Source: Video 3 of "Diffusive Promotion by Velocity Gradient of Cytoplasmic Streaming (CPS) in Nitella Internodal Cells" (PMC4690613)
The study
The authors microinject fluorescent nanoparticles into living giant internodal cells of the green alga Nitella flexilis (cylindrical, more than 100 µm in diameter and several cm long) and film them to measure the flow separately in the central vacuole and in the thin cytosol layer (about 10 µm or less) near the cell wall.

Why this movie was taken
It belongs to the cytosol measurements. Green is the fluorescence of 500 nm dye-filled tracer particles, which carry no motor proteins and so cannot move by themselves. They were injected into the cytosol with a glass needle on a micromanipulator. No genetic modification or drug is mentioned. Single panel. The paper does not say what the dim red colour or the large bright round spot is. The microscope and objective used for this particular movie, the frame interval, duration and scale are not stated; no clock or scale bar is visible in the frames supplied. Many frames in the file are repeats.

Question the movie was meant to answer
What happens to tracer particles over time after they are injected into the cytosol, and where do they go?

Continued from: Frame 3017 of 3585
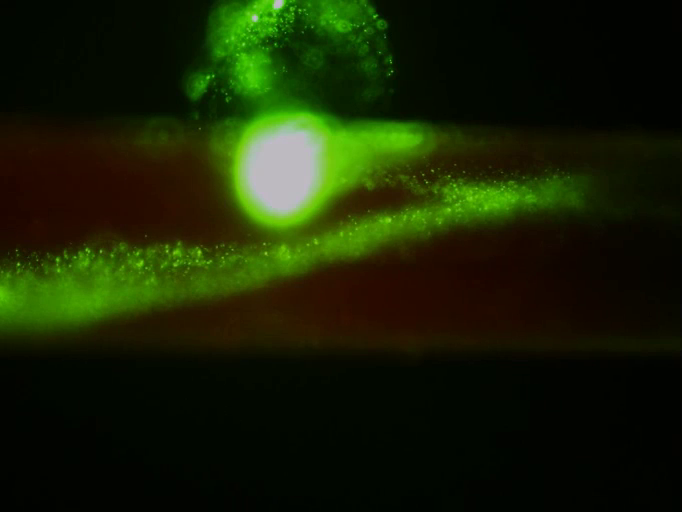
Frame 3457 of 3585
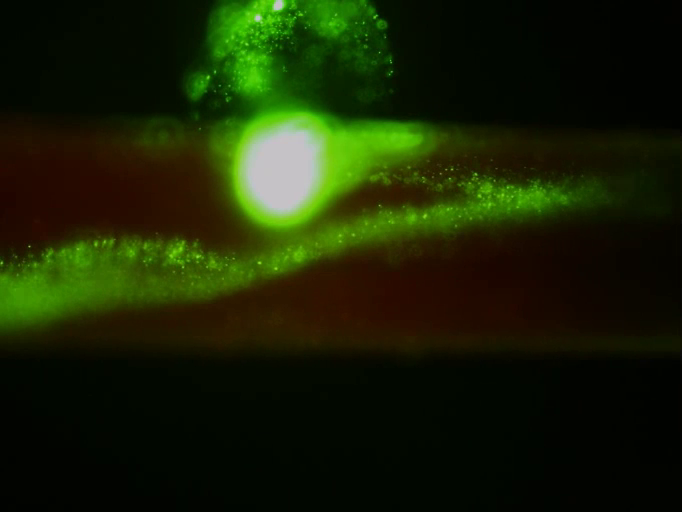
The two opposing streams keep stretching the deposit. The tracers in the opposite arm advance by roughly a seventh of the cell's width, while the lower arm moves a sixth the other way and its brightest haze withdraws toward the edge of view. The cleared wedge beneath the saturated body lengthens behind the departing tracers. The body stays fixed, but a sparse file of tracers along the wedge's upper side still trails back to its wall patch and is carried off slowly. A small supply from there can't be excluded.

The swarm's sharp edge arches slightly toward the midline and dips beside the neck, mostly in the first half of the interval. Its recognisable clumps drift back by only about a twentieth in all, and more slowly than before. Tracers just inside the edge again follow the lower stream, so the neutral line has returned nearly to the swarm's edge and its clumps now lie close to it. Tracers nearer the neck continue into the opposite stream, leaving the dip. A slight focus change or sideways flow could also help reshape this edge.

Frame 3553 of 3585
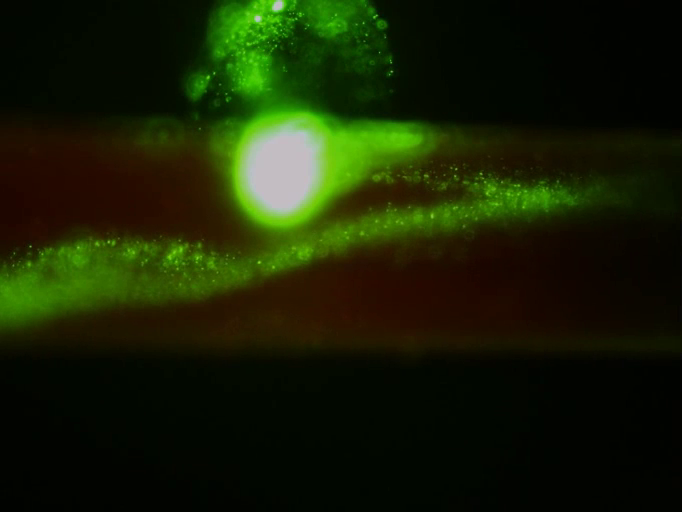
The two streams keep carrying both arms apart at their recent pace. The opposite arm's tracers advance by about a thirty-fifth of the cell's width, and the lower arm moves slightly further the other way. Tracers in the neck also creep into the opposite arm, and nothing stops, surges or reverses.

The swarm's sharp edge is the exception. Its recognisable clumps hold the same places along the axis while the arms on both sides move. Since cytosol moves on both sides of them, they probably lie at the neutral line, which had drawn close to this edge. Sticking could look the same, but a general weakening of the streams could not.

The cleared wedge beneath the saturated body doesn't refill, and the body stays fixed. The tracers outside the wall don't move along the cell, so streaming remains confined to the cell's interior.

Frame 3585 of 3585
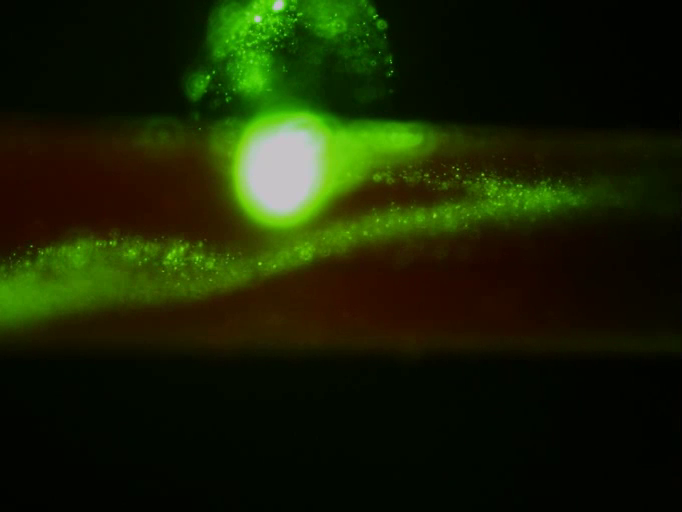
The two arms still creep apart in these last few frames, each by about a hundredth of the cell's width, while the sharp edge clumps keep their places. The streams are thus running to the end of the movie. Whether the edge clumps are slow near the neutral line or stuck stays unresolved, though their earlier backward drift favours slow.

Over the whole movie, the cytosol has sheared one compact deposit into two arms carried in opposite directions along the cell, joined by a thin neck, and tracers on the lower side have left view. Motorless particles must be moved by the surrounding fluid, most simply cytosol dragged by myosin-driven organelles, though this movie shows neither myosin nor actin. The saturated body and the particles outside the wall never joined the flow as a whole, although a few tracers kept moving off from the body's margin, so only part of the load appears to have reached moving cytosol.

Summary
In characean cells generally, myosin XI pulls organelles along actin bundles, and two bands of opposite actin polarity drag cytosol in opposing streams that meet at neutral lines (PMC4590424). This movie shows neither protein, only motorless tracers moved by fluid. Times are frame numbers; repeated frames are evenly spread, so paces can be compared but not turned into speeds.

At frame 1 the cell holds a dense oblique deposit with short tails. By frame 97 both tails have advanced by about a twentieth of a cell width, and between frames 105 and 801 the deposit itself tilts and stretches. Edge tracers that barely moved before frame 1025 run against the lower arm by frame 1249. From about frame 1000 to 2600 the swarm beside the lower arm slows almost to rest and the neutral line moves into it by about a tenth of a cell width; by frame 3457 the swarm moves with the lower stream again and the line has returned nearly to its edge. By frame 2505 the neck has narrowed, with tracers passing through it, and a cleared gap has opened beside the saturated body. By frame 3585 two diluted arms remain, with much of the lower one out of view.

The saturated body stays fixed. The particles outside the wall slowly rearrange without streaming along the cell.

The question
Tracers injected into the cytosol are carried passively in two opposite directions along the cell. Their deposit is sheared into two arms, thinned and gradually exported from view, without visible scattering across the cell. Frames 1, 809, 1705, 2505 and 3585 show this best; frame 1249 shows the opposing motions side by side.

The movie answers clearly what happens near the injection site, but only partly where the tracers go. Their later path, any return around the cell ends and eventual mixing lie outside the view. It gives no absolute speed, and the cytosolic location comes from the authors' injection, since the frames do not resolve the membrane around the vacuole.

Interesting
1. The saturated body never moves, and until about frame 2500 tracers of the opposite arm nearest it travel at roughly half the pace of those toward the midline. It could be a wound plug obstructing nearby flow. A sparse file of tracers keeps leaving its margin, so it may leak a little, or slow tracers hidden in its glare may be emerging. Its immobility is certain, its identity a guess, and the lag fairly sure. Staining for callose or new wall material and depth-resolved flow mapping would test this.

2. The neutral line seems to shift into the swarm and back, so the same part of the cell slows, nearly stops and then streams again. Cortical actin tracks are not expected to move so readily, so local drive or resistance may have changed. The change in motion is fairly sure, but a defocused particle moving against its neighbours around frame 3017 leaves depth overlap possible. Confocal tracking alongside labelled actin and chloroplast files would separate these.

3. Tracers in each arm travel only a little over one cell width in 3585 frames, while a very faint defocused patch on the lower side covers nearly two cell widths in about 1200. The deposit may therefore sit in unusually slow cytosol near the puncture or the neutral line, or the patch may lie at a faster depth. In this study's companion movies, needle entry and withdrawal stop streaming, so a lasting slowdown is plausible, perhaps through calcium entry. Confidence is low without timing. Timed organelle tracking before and after puncture, near and far, with calcium imaging, would test it.

